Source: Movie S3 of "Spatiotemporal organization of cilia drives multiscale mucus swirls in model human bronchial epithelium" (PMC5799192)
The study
The authors grow human bronchial epithelium at an air-liquid interface, with basal cells, mucus-producing goblet cells and ciliated cells. They film the beating cilia and the fluid on top, and ask how the arrangement of cilia relates to mucus transport in health, asthma and chronic obstructive pulmonary disease.

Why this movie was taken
It shows the surface of one culture at low magnification, to look at mucus over an area much larger than single cells. The text links it to commercial healthy-donor cultures (MucilAir) received while still differentiating, but also cites it more generally, so the exact sample is uncertain. Single grey panel, apparently transmitted light, no colour marker; the immobile background has been removed by image processing. Elsewhere the authors track mucus by its own irregularities, embedded dead cells or fragments, or added 1 µm beads; what the dark particles are here is not stated. Printed clock 0 to 68.32 s, about 0.16 s per frame. Scale bar 200 µm.

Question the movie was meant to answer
Does material on the epithelial surface move, along what paths, and how does this compare between regions of the same culture?

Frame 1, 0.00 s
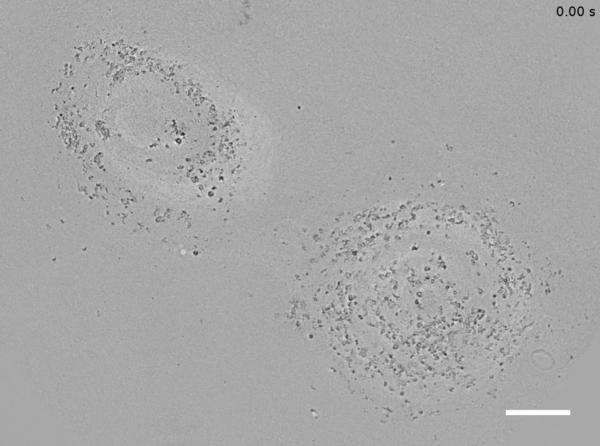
This is a human bronchial epithelium grown at an air-liquid interface, where basal cells replenish the layer, goblet cells secrete gel-forming mucins, and ciliated cells beat in the thin fluid beneath the mucus. In the airway, each cilium makes a fast effective stroke and a slower recovery stroke. When neighbouring ciliated cells share a beat direction, their pushes add up and carry mucus, with its trapped cells and particles, toward the throat. A culture dish has no such exit, so the path mucus takes depends on how far ciliary directions agree across the tissue, which the film probes by following surface material over hundreds of cells.

At this first moment, the surface material is concentrated in two rounded territories, roughly 600 and 700-800 µm across, each far wider than a single cell. In the upper-left one, grains and clumps form a broken ring around a sparser centre; in the lower-right one, they fill much of the interior in roughly concentric bands. Many are around 10 µm or larger, which suits shed or dead cells caught in mucus better than single 1 µm beads. This arrangement suggests two local swirls, but one frame cannot show motion or its direction. Because the immobile background was subtracted, the emptier surroundings may still hold stationary mucus and cells.

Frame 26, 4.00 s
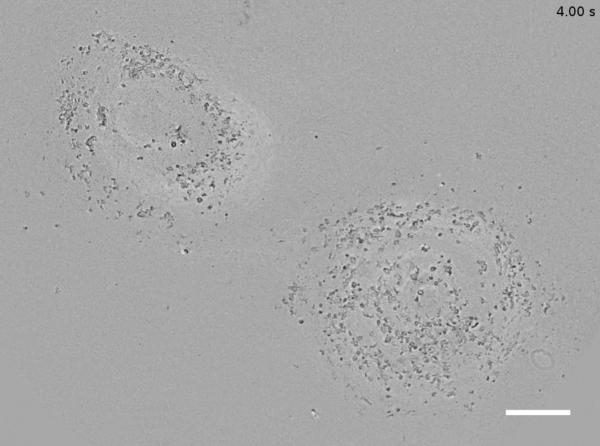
The epithelium is transporting its surface material, and both territories are swirls turning clockwise. Clumps rise along the left flanks, run rightward across the tops and descend on the right. Rim clumps move roughly 10-13 µm/s, and those near the swirl centres move more slowly, as expected for rotation. The circulations extend beyond the dense patches: isolated particles arc above the lower-right swirl at about 20-25 µm/s, and others sweep round the lower-left of the upper-left one at around 30 µm/s. The emptier surroundings are therefore partly flowing, though a few objects stay fixed, such as the oval beside the lower-right swirl.

Ciliated cells probably share beat direction with their neighbours, with that direction turning gradually around each centre; their individual strokes are not resolved here. Smooth advance of neighbouring clumps suggests that mucus or fluid couples those pushes. Residual liquid flow remains possible, but should decay rather than persist.

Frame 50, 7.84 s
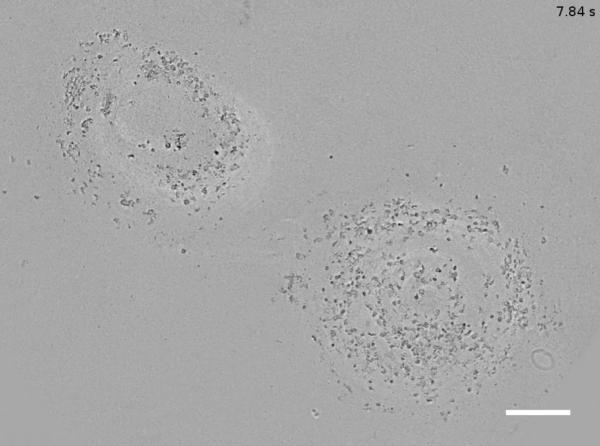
Both swirls keep turning clockwise without slowing, which favours continuing ciliary drive over leftover flow: mucus flow on such cultures is governed by viscosity (PMC7242329), so an unpushed swirl should stop quickly. In the upper-left swirl, transport now shows a clear radial pattern: a rounded, probably dead, cell near the centre creeps at about 4 µm/s, a clump farther out moves at about 11, rim clumps at 11-17, and isolated particles beyond the rim at 28-34. Speed rises roughly with distance from the centre, so much of this surface layer turns at a similar angular rate, about one revolution in 90-110 s. Clumps largely keep their shapes and neighbours, as if mucus links them, though cilia tuned to curved paths could produce the same profile.

Around the lower-right swirl, isolated particles sweep over the top at about 20-25 µm/s. A dark cell just below the upper-left swirl, which slid about 40 µm from the start until roughly 5 s, has now almost stopped while clumps nearby travel at about 15 µm/s, so it has probably caught on the epithelium.

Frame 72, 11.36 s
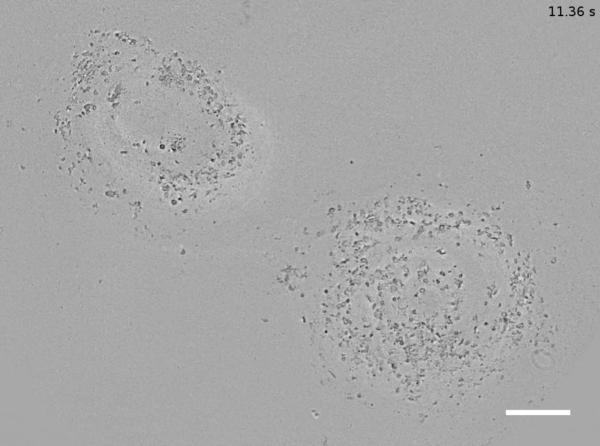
Ciliated cells appear to sustain both clockwise circulations, but at different rates. In the lower-right swirl, a dark clump about 180 µm above the apparent centre advances at roughly 6 µm/s and upper-rim clumps at about 12, implying a turn in roughly two and a half minutes or a little more. The upper-left swirl still turns faster, with left-flank clumps moving at 11-15 µm/s and an isolated particle farther out at about 30. Local differences in ciliary density, beating or alignment, or in mucus load, could explain this; the film cannot separate them.

The earlier near-uniform rotation now looks too simple: a dark cell on the upper-left swirl's right side moves only about 7 µm/s. The clump on the facing, left flank of the lower-right swirl also rises at just 7-8 µm/s. Where two clockwise swirls face each other, their flows oppose, so shear through shared fluid or mucus may slow transport there, although weaker local ciliary drive is equally possible.

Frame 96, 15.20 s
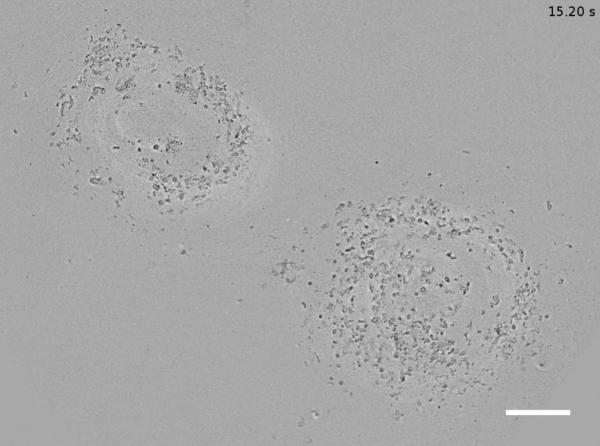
The cilia probably drive the surface layer well beyond the two dense patches. Outside the lower-right swirl, isolated particles pass at about 18-24 µm/s, a rate that would take them round in roughly 125-150 s. Clumps on its upper and right flanks, at 8-13 µm/s, would need about 145-175 s. If only cells under the patch drove the flow, angular speed should fall outside it; instead it holds on the right and rises over the top, so outlying ciliated cells probably push too, while the crowded mucus may add drag. A rounded cell near the swirl's middle hardly shifts, marking its slow hub.

The upper-left swirl is unchanged: inner and rim clumps move at 10-16 µm/s, and distant particles at about 30, so transport remains steady after 15 s.

The oval beside the lower-right swirl, which I called fixed, has faded largely in place to a small remnant, so it is not a reliable sign of stationary mucus. The attached body below the upper-left swirl still holds its position.

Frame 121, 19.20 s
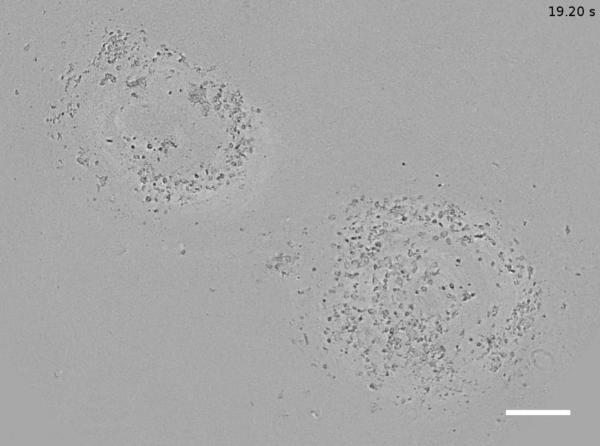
The surface material divides between the two clockwise swirls in the corridor, so their dense parts circulate separately. A loose clump there drifts up and leftward at about 7 µm/s, while a dark particle roughly 75 µm nearer the lower-right swirl moves up and rightward at about 11. A small particle farther along drifts left, under the upper-left swirl, at about 8. This fits opposing swirls meeting at a slow zone where material is drawn to either side, and makes weak net push plausible there even if local cilia beat normally; their beating is not resolved.

Farther out, the circulations are joined: a dark particle that began beyond the upper-left swirl's right rim has curved away from it and now runs above the lower-right swirl at about 20 µm/s. Particles beyond the upper-left swirl's left flank still move at about 30, supporting sustained ciliary drive. Clumps inside the lower-right swirl reach only 5-8 µm/s, and its hub cell barely shifts.

The oval beside that swirl reappears in place as an outline, so its earlier fading probably reflects focus or background subtraction.

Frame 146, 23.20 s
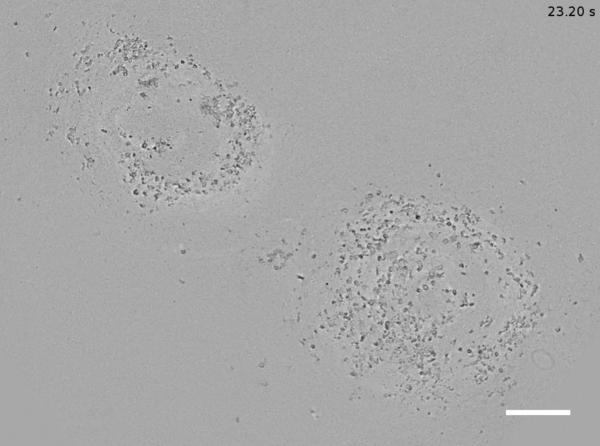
The ciliated epithelium keeps both circulations turning clockwise, and in the upper-left swirl speed still depends on distance from the centre. On the left flank, two clumps more than 200 µm out climb steadily at 18-19 µm/s, while a large clump over the top, only about 150 µm from the centre, moves right at 10-12. Rim material above that clump, about 250 µm out, runs at about 20, so cilia push as well along the top as on the left; the right side remains the slow part of the circuit.

The slow corridor looks local. Its loose clump still drifts up and leftward at about 7 µm/s and a nearby dark particle rises at about 11, yet roughly 240 µm away a particle is carried left beneath the upper-left swirl at about 25. This fits opposing flows partly cancelling between the swirls.

Beyond the lower-right swirl, particles still move at 19-25 µm/s while its hub cell barely shifts, further weakening the leftover-flow explanation.

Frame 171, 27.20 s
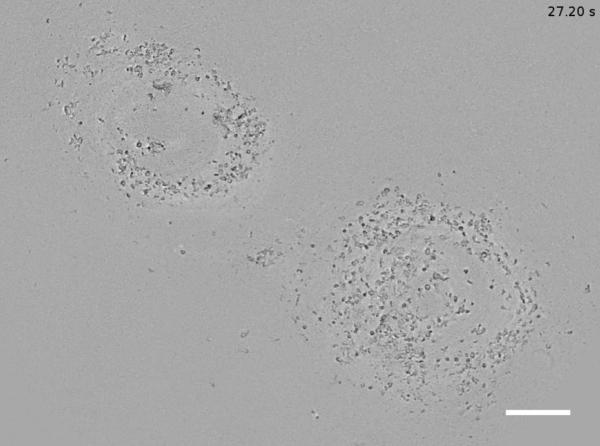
The ciliated epithelium is carrying material out of the slow corridor and into the upper-left circulation. The loose clump there, earlier drifting up and leftward at about 7 µm/s, now heads almost straight left at about 10, while a particle nearer the lower-right swirl rises at about 8. Farther out, particles below and left of the lower-right swirl stream up and leftward at 26-34 µm/s, and one below the upper-left swirl continues left at about 25. On the opposite side, the dark particle that came from beyond the upper-left swirl has passed over the top of the lower-right one at about 20. An outer stream therefore links both swirls at least in that direction, as two neighbouring circulations turning the same way would allow; the return path has not yet been followed on one particle.

A large outer clump over the upper-left swirl's top moves at about 17 µm/s, close to the left flank's 18-21, and a smaller clump nearer the centre at about 11, again fitting a radial gradient.

The lower-right swirl's hub cell still barely shifts.

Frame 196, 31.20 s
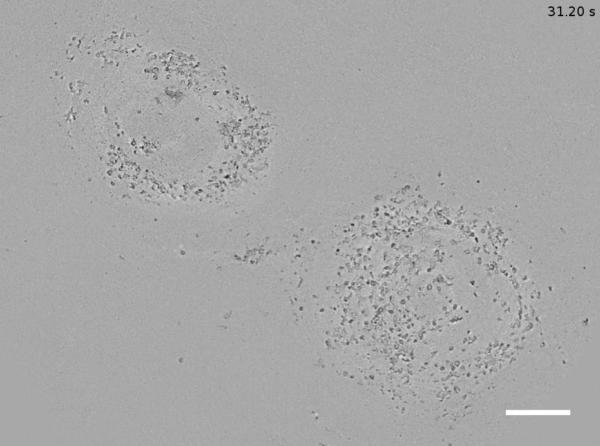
The cilia-driven surface flow is splitting between the two swirls. The loose clump in the corridor keeps moving left at about 9 µm/s, toward the upper-left circulation. A dark cell about 180 µm nearer the lower-right swirl rises at only about 3, probably close to where the opposing flows cancel. Farther out, particles still stream up and leftward at 20-31 µm/s, the faster ones lying farther from the corridor. This supports an outer stream linking the swirls, though still no particle has been followed round both.

Within the lower-right swirl, a cell and a clump on the sparse right side move at about 11 µm/s, only 135-190 µm from the hub cell. That exceeds the 5-8 I gave for interior clumps, so transport there is uneven. Crowded mucus may drag on the other side, or the true rotation centre may lie toward it rather than at the hub cell.

The upper-left swirl holds its earlier speeds.

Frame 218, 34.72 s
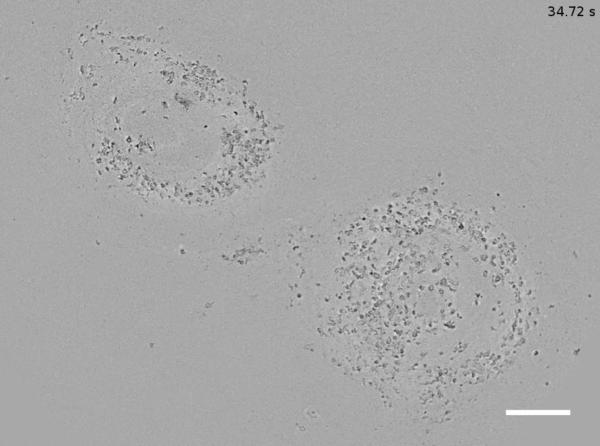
The ciliated epithelium holds both circulations steady at nearly 35 s, and the flow outside the corridor forms a graded stream. The loose clump there still moves left at about 9 µm/s, a small group roughly 200 µm farther out goes up and leftward at about 18, and a particle near 400 µm at about 29. Opposing swirl flows should cancel most in the corridor and less farther away, so the gradient fits that view, although locally weaker ciliary drive could add to it. The clump may also be lengthening slightly, as if its front is pulled faster than its rear.

In the lower-right swirl, a cell right of the hub cell descends at about 10 µm/s, and a clump below it moves down and leftward at about 8. Their directions place the rotation centre near or just below the hub cell, weakening my suggestion that it lies toward the crowded side. Mucus drag or weaker ciliary push there is now likelier.

Beyond that swirl's right flank, particles reach 25-27 µm/s.

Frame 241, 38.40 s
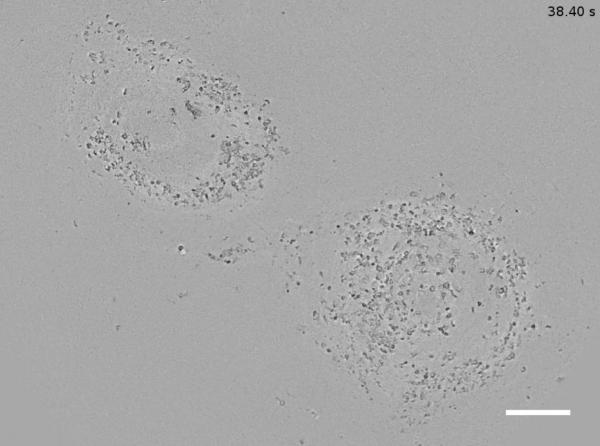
The ciliated epithelium keeps both clockwise circulations going, but surface material on the upper-left swirl's right side is bunching as it travels. A dark inner cell approaches the crowded cluster there at about 10 µm/s, while the cluster descends at only about 6, so the gap between them narrows. Outward speed increase therefore fails on this flank, although left-flank clumps still climb at about 16. Weaker ciliary drive, mucus drag or shear near the opposing swirl could slow this sector; slowing may itself help concentrate cells and mucus.

The linking-stream idea gains support below the upper-left swirl: particles continue up and leftward at 24-32 µm/s, and one farther along now climbs as much as it moves left, at about 25. Its path is bending round that swirl. The corridor clump still follows leftward, at about 11.

Outside the lower-right swirl, particles still move at 17-28 µm/s, so transport shows no general decline.

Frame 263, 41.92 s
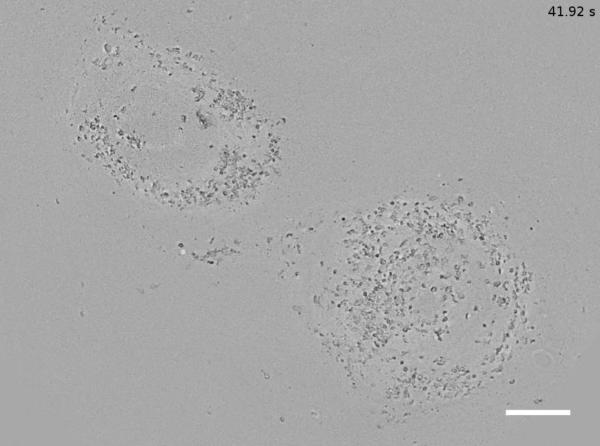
The cilia-driven flow appears to part in the corridor between the swirls. A dark particle there barely shifts, at about 3 µm/s, while one roughly 80 µm nearer the lower-right swirl rises rightward at about 8. On the other side, the loose clump heads left at about 14, faster than the earlier 11 and 9. Speed rising away from a near-still point is what opposing circulations should produce, without needing faulty cilia there. The clump is closing on the attached body, which has itself slipped nearly 10 µm toward the upper-left swirl before any contact, so it is held only loosely.

The outer stream keeps bending round the upper-left swirl: particles below its left side run at 32-34 µm/s, and one farther along climbs more than it moves left, at about 26.

On that swirl's right side an outer rim cell moves at about 18-19 µm/s, while the inner cluster still lags at 6-7 as a clump behind it advances at about 14. Material crossing the same place was nearly as slow, at 9-10, in the opening seconds, before the cluster arrived. The slow sector therefore belongs mainly to that part of the surface, through weaker ciliary push or the opposing swirl; drag from the cluster can add only a little.

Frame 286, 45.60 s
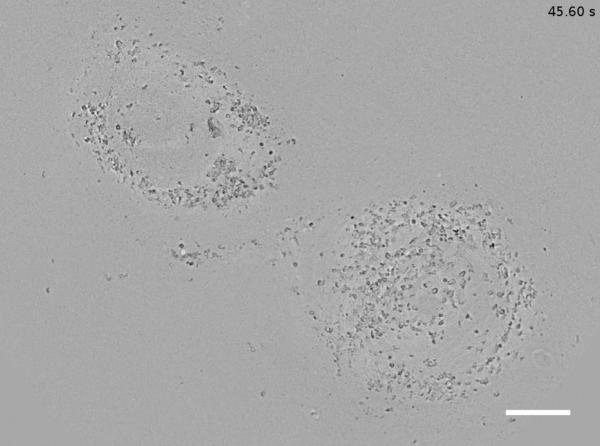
The ciliated epithelium is carrying the corridor clump along the underside of the upper-left swirl, and its contact with the attached body has not visibly stopped it. The clump's leading edge reaches that body and just passes it, while a dark cell in the clump continues left at about 17 µm/s, up from 14. The front advances slightly faster than the rear, so the clump lengthens from about 165 to 175 µm; mucus probably holds it together as faster flow ahead draws it out. Any adhesion is too weak to stall it yet, although the tail has still to pass. A small group behind it moves at only about 11, as expected closer to the near-still point, where a dark particle drifts at about 4.

Farther out, the linking stream persists at 24-35 µm/s. On the upper-left swirl's right side, the lagging cluster still moves at about 6 µm/s while the crowd behind approaches at about 18, so bunching continues there. The lower-right swirl is essentially unchanged, with outside particles at 16-28 µm/s around a nearly still hub cell.

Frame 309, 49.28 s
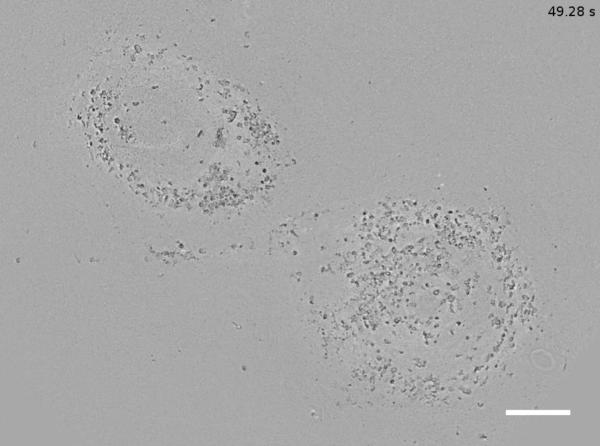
The ciliated epithelium carries the corridor clump along the underside of the upper-left swirl as a drawn-out strand. Its leading edge moves left at about 20 µm/s and its rear at nearly the same, so its length stays at roughly 160-180 µm; the stretching came earlier, while the front was speeding up ahead of the rear. Flow that speeds up along its path would pull a soft mucus strand this way, and stretching should ease once the whole strand is in the faster part. The attached body stays put while a dark cell in the clump passes it at about 20, so any sticking is weak.

Behind it, the corridor group is spreading as opposing circulations draw material apart. A dark particle rises rightward at about 9 µm/s while a neighbour goes up and slightly leftward at about 7, widening their separation from about 70 to 95 µm.

On the upper-left swirl's right side, the inner cluster still lags, at about 7-8 µm/s, while the crowd behind advances at about 15. Outer particles keep moving at 26-35, and the lower-right hub cell barely shifts, so the drive is sustained.

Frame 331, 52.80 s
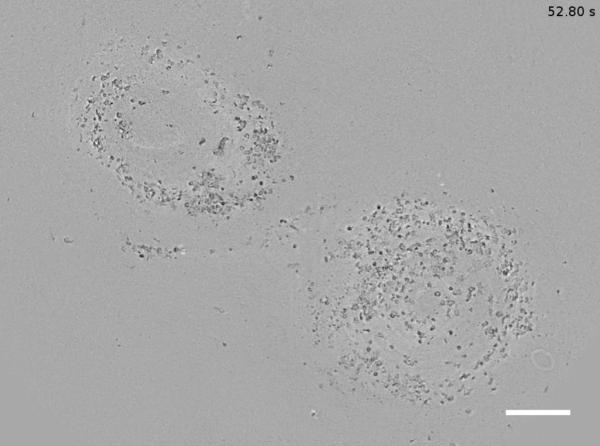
The ciliated epithelium has carried the corridor clump almost entirely past the attached body, which now sits at its trailing end and is not part of it. That cell held still while most of the clump went by, then from about 51 s slipped some 15 µm in the same direction, as if the passing mucus or flow briefly tugged it along. The clump's rear now keeps up with its front, at about 20 µm/s, and its own length is roughly 160-170 µm, so stretching has stopped. The rear has probably entered the faster flow already pulling the front. A few small particles behind are being left farther back, suggesting that little mucus ties them to the clump.

The near-still point persists upstream: two small cells there creep upward at about 3-5 µm/s, while a dark particle toward the lower-right swirl goes up and rightward at about 8-9, widening the gap.

The return limb of the outer stream is now clear: one particle followed since about 21 s from below and left of the lower-right swirl has crossed to the upper-left swirl's far left side, roughly 1 mm at about 31 µm/s. On that swirl's right side, the inner cluster descends at about 8 µm/s and a clump behind at about 11, so bunching continues more slowly. The lower-right hub cell barely shifts.

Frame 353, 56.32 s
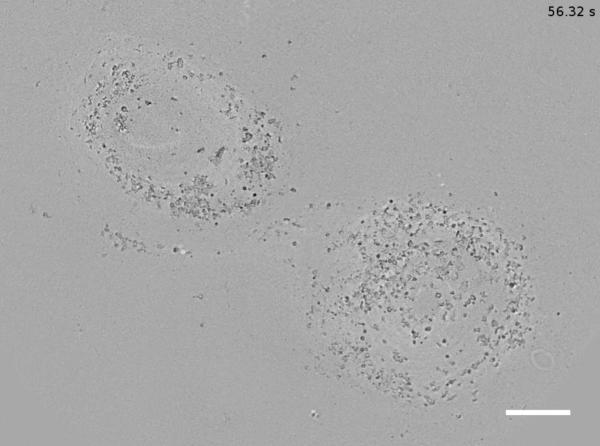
The ciliated epithelium has carried the corridor clump clear of the attached body. That cell is nudged a few micrometres farther in the same direction, about 20 µm since 51 s, and from about 54 s it holds again while the clump leaves, so the mucus neither stalled on it nor carried it off. The clump's front has turned and now goes up and leftward at about 22 µm/s; its rear follows at a similar speed, with a few fragments trailing. Its length is about 155-160 µm, slightly less than before, and the strand tilts along the curve, as soft mucus would when following a circulating flow. Corridor material has thus joined the path around the upper-left swirl rather than simply drifting away.

Farther out, particles at that swirl's lower left climb more than they move left, at about 30 µm/s, and others beyond its upper right travel down and rightward at 28-34. One dark rim particle, below the swirl at the start, has now been followed up the left flank and over the top, about half a circuit at roughly 20 µm/s, so the outer rim does circulate.

Near the still point, a dark cell creeps upward at only 2-3 µm/s. The upper-left swirl's inner cluster still lags at about 8, and the lower-right hub cell barely shifts, so the pattern of ciliary drive appears stable.

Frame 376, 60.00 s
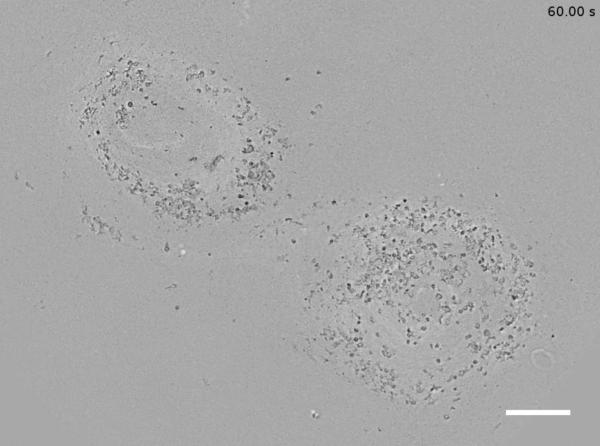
The ciliated epithelium now drags the stuck dark cell below the upper-left swirl to a new position. It holds still until about 58 s and then slides left, reaching roughly 13 µm/s, as small cells or fragments arriving from the corridor touch it and pass. By 60 s it has gone nearly 30 µm and its outline is briefly drawn out. A cell held by sticky mucus or a short tether, and freed when passing material pulls on it, would move in such steps. The bright spot left behind is not a remnant: background subtraction prints a pale copy where this cell sat for the longest time. The cell is therefore one moving unit, held only for spells.

The clump's front and tail both move up and leftward at about 23-24 µm/s, so the whole strand has entered the curved flow and stretching has ended.

Elsewhere outer particles run at 24-36 µm/s, while the corridor's near-still cell and the lower-right hub barely shift, so the ciliary drive remains steady after a full minute.

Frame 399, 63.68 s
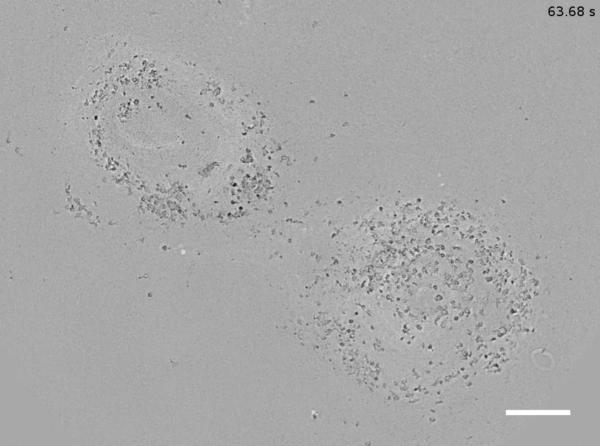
The ciliated epithelium is feeding its outer stream from the upper-left swirl toward the lower-right one, as well as back again. Beyond the upper-left swirl's right rim, two neighbouring particles head down and rightward at about 25 µm/s, and their gap widens from roughly 30 to 55 µm, as expected where flow approaching the corridor starts to split. The dark particle that took this route from the film's start has meanwhile passed over the lower-right swirl and down its right flank, now at 12-18 µm/s toward its lower right, so this limb of the stream has been followed on a single particle.

The mucus strand keeps its length as it climbs and tilts around the upper-left swirl at about 23 µm/s, so it moves almost as a unit.

The stuck cell below the upper-left swirl has stopped once more. It slid a few micrometres further until about 61 s, some 35 µm in all, and has held since then while other particles pass, so it has probably re-attached or reached the end of a mucus tether.

The crowd on that swirl's right side moves at about 12 µm/s while the inner clump manages 6. The lower-right hub cell barely shifts.

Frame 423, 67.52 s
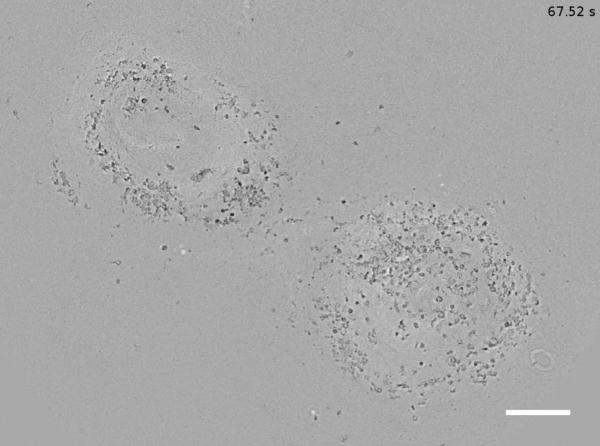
The ciliated epithelium is carrying material from the upper-left swirl's outer flow towards a path over the lower-right one. The two neighbouring particles followed before now head mostly right, at about 20 and 26 µm/s, and their gap widens from about 55 to 80 µm. They repeat the start of the route taken by the earlier dark particle, now at the lower-right swirl's lower-right edge after travelling more than 1.3 mm, so the outer stream is a lasting path.

On the opposite side, the mucus strand climbs at 19-24 µm/s, with its tail swinging outward so that it steepens along the curve. A dark cell near the still point creeps at only about 3.

The stuck cell below the upper-left swirl stays put while particles pass at 23-27 µm/s, so it is held again, by adhesion or a mucus tether.

Almost to the film's end, with the lower-right hub cell still barely shifting, steady transport favours coordinated ciliary drive, although no full circuit was followed. Within this field mucus mainly follows curved paths, with transport differing sharply between hubs, crowded patches, corridor and outer stream.

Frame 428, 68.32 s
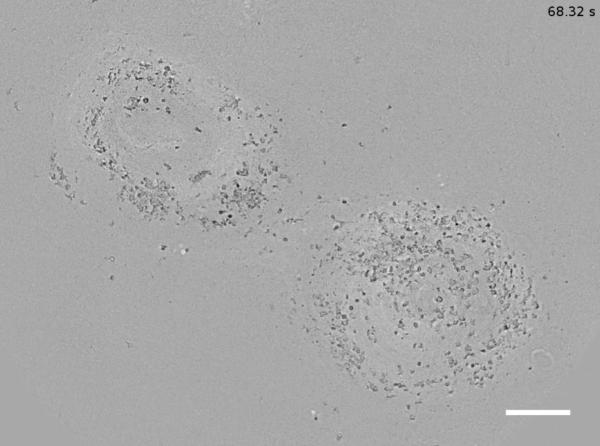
The ciliated epithelium ends the film in the same state: less than a second has passed, and both clockwise circulations run at their earlier speeds. Around the upper-left swirl's centre, a rounded cell above it moves right at about 8 µm/s while one below it moves left at about 5, so the surface layer turns about a point between them. The mucus strand climbs at about 22 µm/s, and outer particles at the lower left pass at 26-30. The two particles heading toward the lower-right swirl keep their roughly 80 µm gap, the nearer one at about 20 µm/s, so this interval adds no clear further splitting. The lower-right hub cell does not measurably move.

The steadiness suits sustained, locally aligned ciliary drive, although neither beat direction nor beat frequency was seen. The longest-followed rim particle has now covered about two thirds of the upper-left circuit, still short of a full turn, and some outer particles leave the field, so the outer stream may also carry material elsewhere.

